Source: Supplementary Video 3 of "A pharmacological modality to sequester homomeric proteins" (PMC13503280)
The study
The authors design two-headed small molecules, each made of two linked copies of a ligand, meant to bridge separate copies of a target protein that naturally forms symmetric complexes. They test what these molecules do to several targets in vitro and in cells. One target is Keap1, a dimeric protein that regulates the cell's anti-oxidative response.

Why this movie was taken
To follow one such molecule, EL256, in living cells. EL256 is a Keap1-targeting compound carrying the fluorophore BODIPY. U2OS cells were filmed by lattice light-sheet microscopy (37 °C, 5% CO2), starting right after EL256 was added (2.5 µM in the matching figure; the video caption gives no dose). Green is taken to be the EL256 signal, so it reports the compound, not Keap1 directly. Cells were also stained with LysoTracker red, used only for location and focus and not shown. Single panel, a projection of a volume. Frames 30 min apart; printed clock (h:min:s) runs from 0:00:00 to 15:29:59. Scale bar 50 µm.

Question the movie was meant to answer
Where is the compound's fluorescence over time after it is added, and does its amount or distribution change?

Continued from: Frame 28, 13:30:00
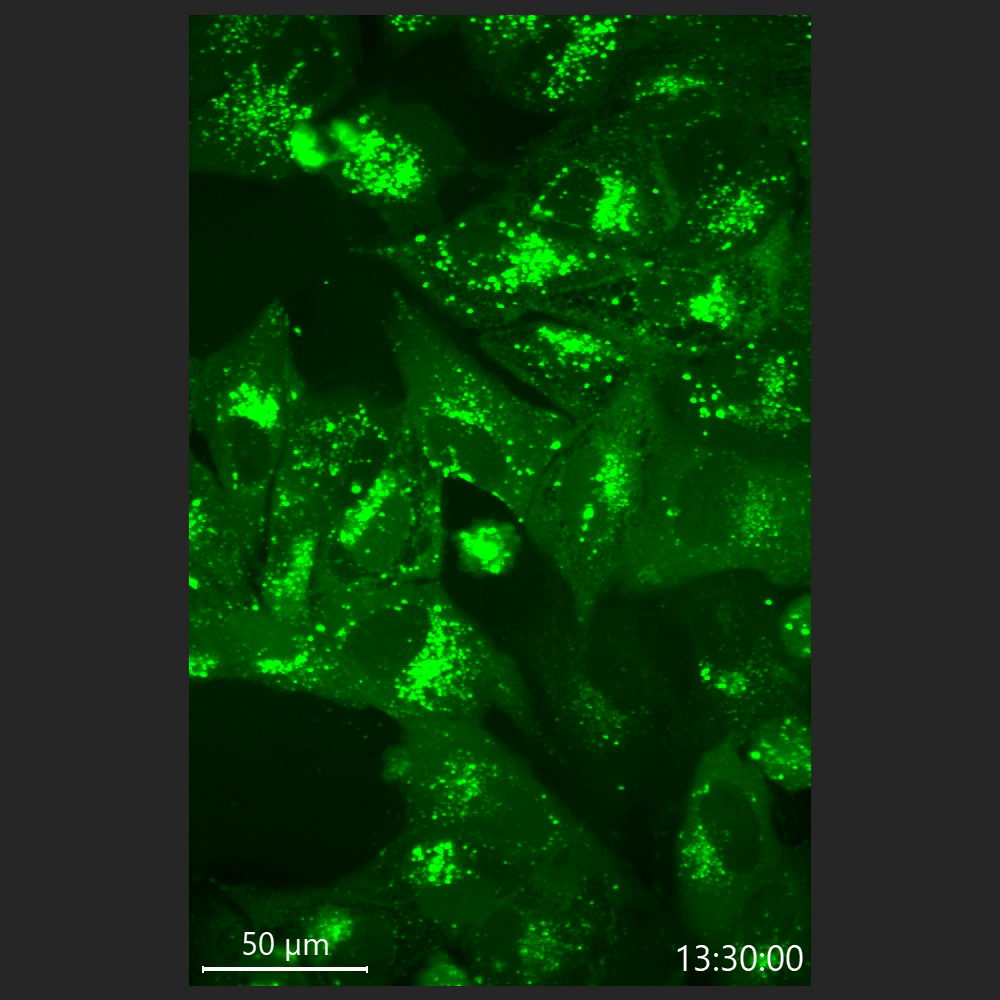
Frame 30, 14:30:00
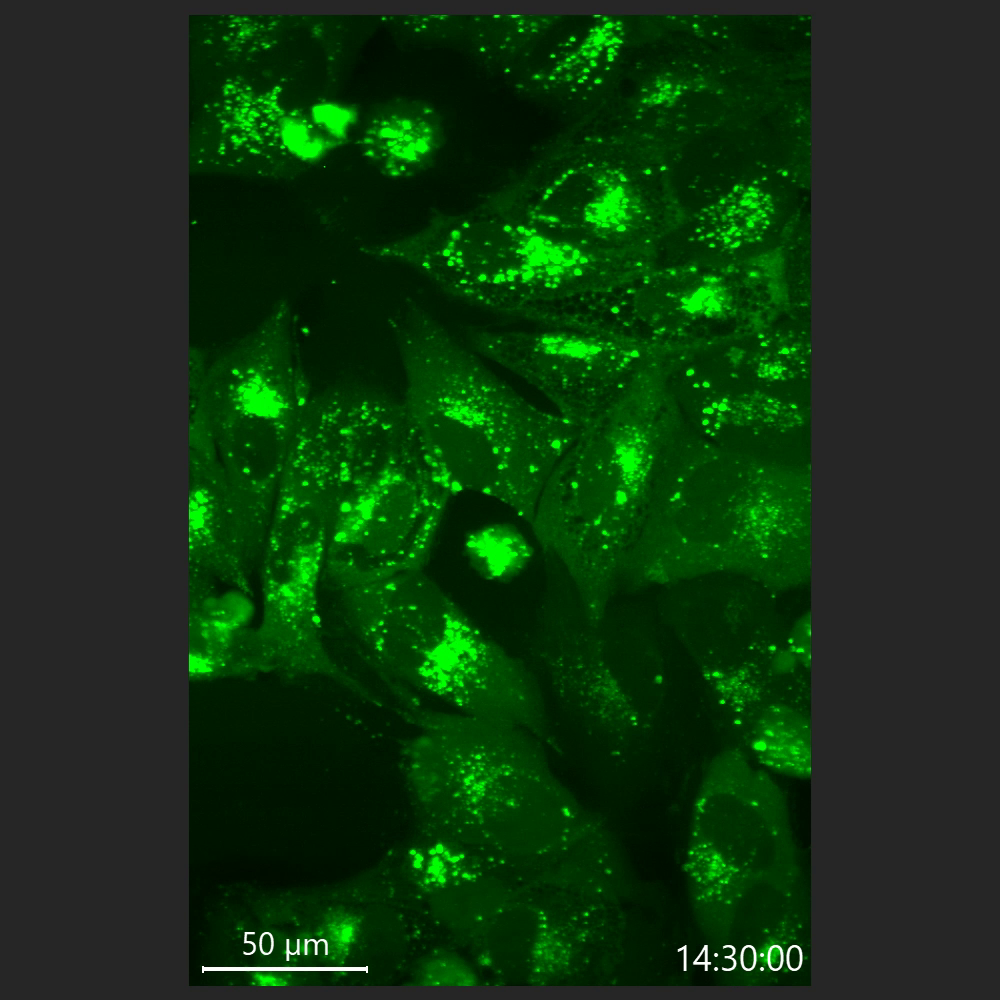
The cells still hold EL256 in perinuclear bodies, while more of them lose attachment. The upper central cell's neighbour keeps its cluster, and its row of dots around the nuclear edge becomes larger and more distinct by 14:30. This probably reflects vesicle fusion or continued loading, though growing Keap1–EL256 assemblies inside them could contribute.

The retracting cell near the top shrinks into a compact ball by 13:59 and loses its dim surrounding cytoplasm by 14:30. At the left edge, a spread cell abruptly pulls back after 13:59, leaving a hazy, bleb-like bulge; stress or early death is more likely than mitosis. The central rounded cell remains undivided after three hours, its bright cluster intact.

Other cells recover or adapt: the slit beside the vacuolated cell shortens as its edge spreads back, so that retraction was reversible. Vacuoles stay packed in a honeycomb and surround the cluster of the cell to its right, still excluding the compound. Without untreated cells, neither vacuolation nor rounding can be assigned to EL256.

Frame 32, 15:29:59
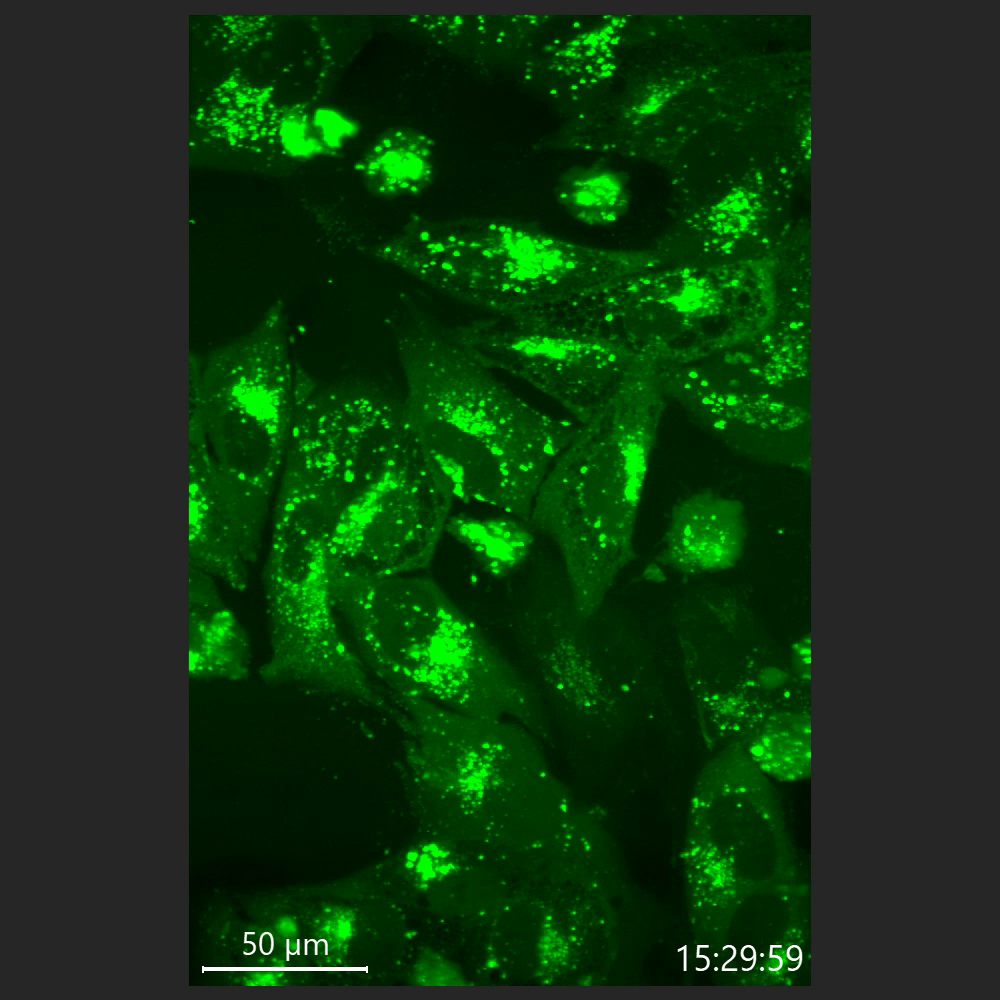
The cells keep EL256 in perinuclear bodies even as more of them round up. The upper central cell's neighbour retracts from its nuclear-edge dots inward between 14:30 and 15:00, becoming a lumpy ball with a bright core, while the upper central cell stays spread with its cluster intact. After 15:00 a broad cell to the right rounds within one interval and leaves a large gap. Its cytoplasm looks brighter, probably because it is thicker. Mitotic entry remains possible for both, although the first cell's lumpy edge suggests stress.

The central rounded cell elongates with a ragged edge but does not divide; limited re-spreading or deterioration could explain this. Some vacuoles in the honeycombed cells enlarge, probably by fusion or swelling.

Over the whole movie, the cells shift from little detectable compound to a modest cytoplasmic pool and much brighter, mobile perinuclear bodies. This supports uptake and concentration, but cannot separate Keap1–EL256 assemblies from lysosomal trapping, or attribute the rounding to EL256.

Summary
U2OS cells carry Keap1, a mainly cytoplasmic dimer that, in other work, holds Nrf2 for degradation (PMC4668279). EL256 is meant to bridge Keap1 dimers, and its BODIPY shows where the compound goes. At 0:00:00 the cells hold little detectable compound apart from scattered spots, many of them transient. From 0:30 a cytoplasmic haze appears and then strengthens, with nuclei staying darker. Fine puncta are clear by 1:00 and stand out much more from 3:30 to 4:00, partly because focus sharpens. Through 15:29:59 they become brighter, often larger, and crowd beside nuclei. Some clusters loosen and regather (6:00 to 9:59), which suits endosomes or lysosomes, although single bodies cannot be followed at 30 min intervals. Mobility alone does not exclude protein assemblies: Keap1-containing p62 bodies also move and fuse in other cells (PMC7782522). Vacuoles that exclude the compound appear from 6:30 to 7:00. Some cells round and retract from 4:30, more often after 11:00, and at least one fragments by 11:00. Other cells stay spread and loaded to the end.

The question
The movie partly answers the question. The amount and distribution of EL256 signal clearly change: nearly absent from cells at 0:00:00, it forms a cytoplasmic haze and puncta by 4:00:00, then bright perinuclear bodies by 9:59:59 that are denser still at 13:30:00 and 15:29:59. From 6:00 to the end the displayed signal in bodies rises more than fourfold, while the haze above background gains less than half. Accumulation therefore continues for hours, mostly in bodies, with no general loss of signal. These amounts are only approximate, since the brightest clusters saturate and rounded cells are thicker. The movie cannot identify the bodies or show Keap1 in them, because neither LysoTracker nor Keap1 is displayed and there is no non-bridging control; the paper's other two movies of this compound also show EL256-treated cells.

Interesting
1. Compound-free vacuoles form beside loaded puncta from 6:30 to 7:00, pack into honeycombs by about 9:30, and some enlarge late. Similar ones appear in a second EL256 field (Supplementary Video 1). They could be swollen endosomes or macropinosomes. I am confident they form, but not of their cause. Fluid-phase dextran, PIKfyve or Rab markers, and vehicle or BODIPY-only controls would test this.

2. Several cells round up, some for hours, and I see no clear division. One rounds by 6:00 and leaves view; a cell like it returns there and spreads by 11:30, so rounding may sometimes reverse, or a division may have gone unseen. Stress, death or mitotic arrest, caused by compound or illumination, could explain the others. Rounding is certain; its cause is not. A DNA marker, a caspase reporter, and untreated and unilluminated cells would separate these.

3. Cells load unevenly: two neighbouring cells at lower right keep a dim cytoplasm to the end, yet one builds a bright perinuclear cluster by 13:30 while the other's puncta stay weaker. The diffuse and punctate pools are therefore not tightly linked. Less Keap1, efflux, or thinner, flatter cells could explain the dim cytoplasm. I am fairly sure of the difference, partly because it persists, but unsure of the reason. Volume-corrected signal, Keap1 immunostaining of the same cells, Keap1 knockout and efflux inhibitors would test this.

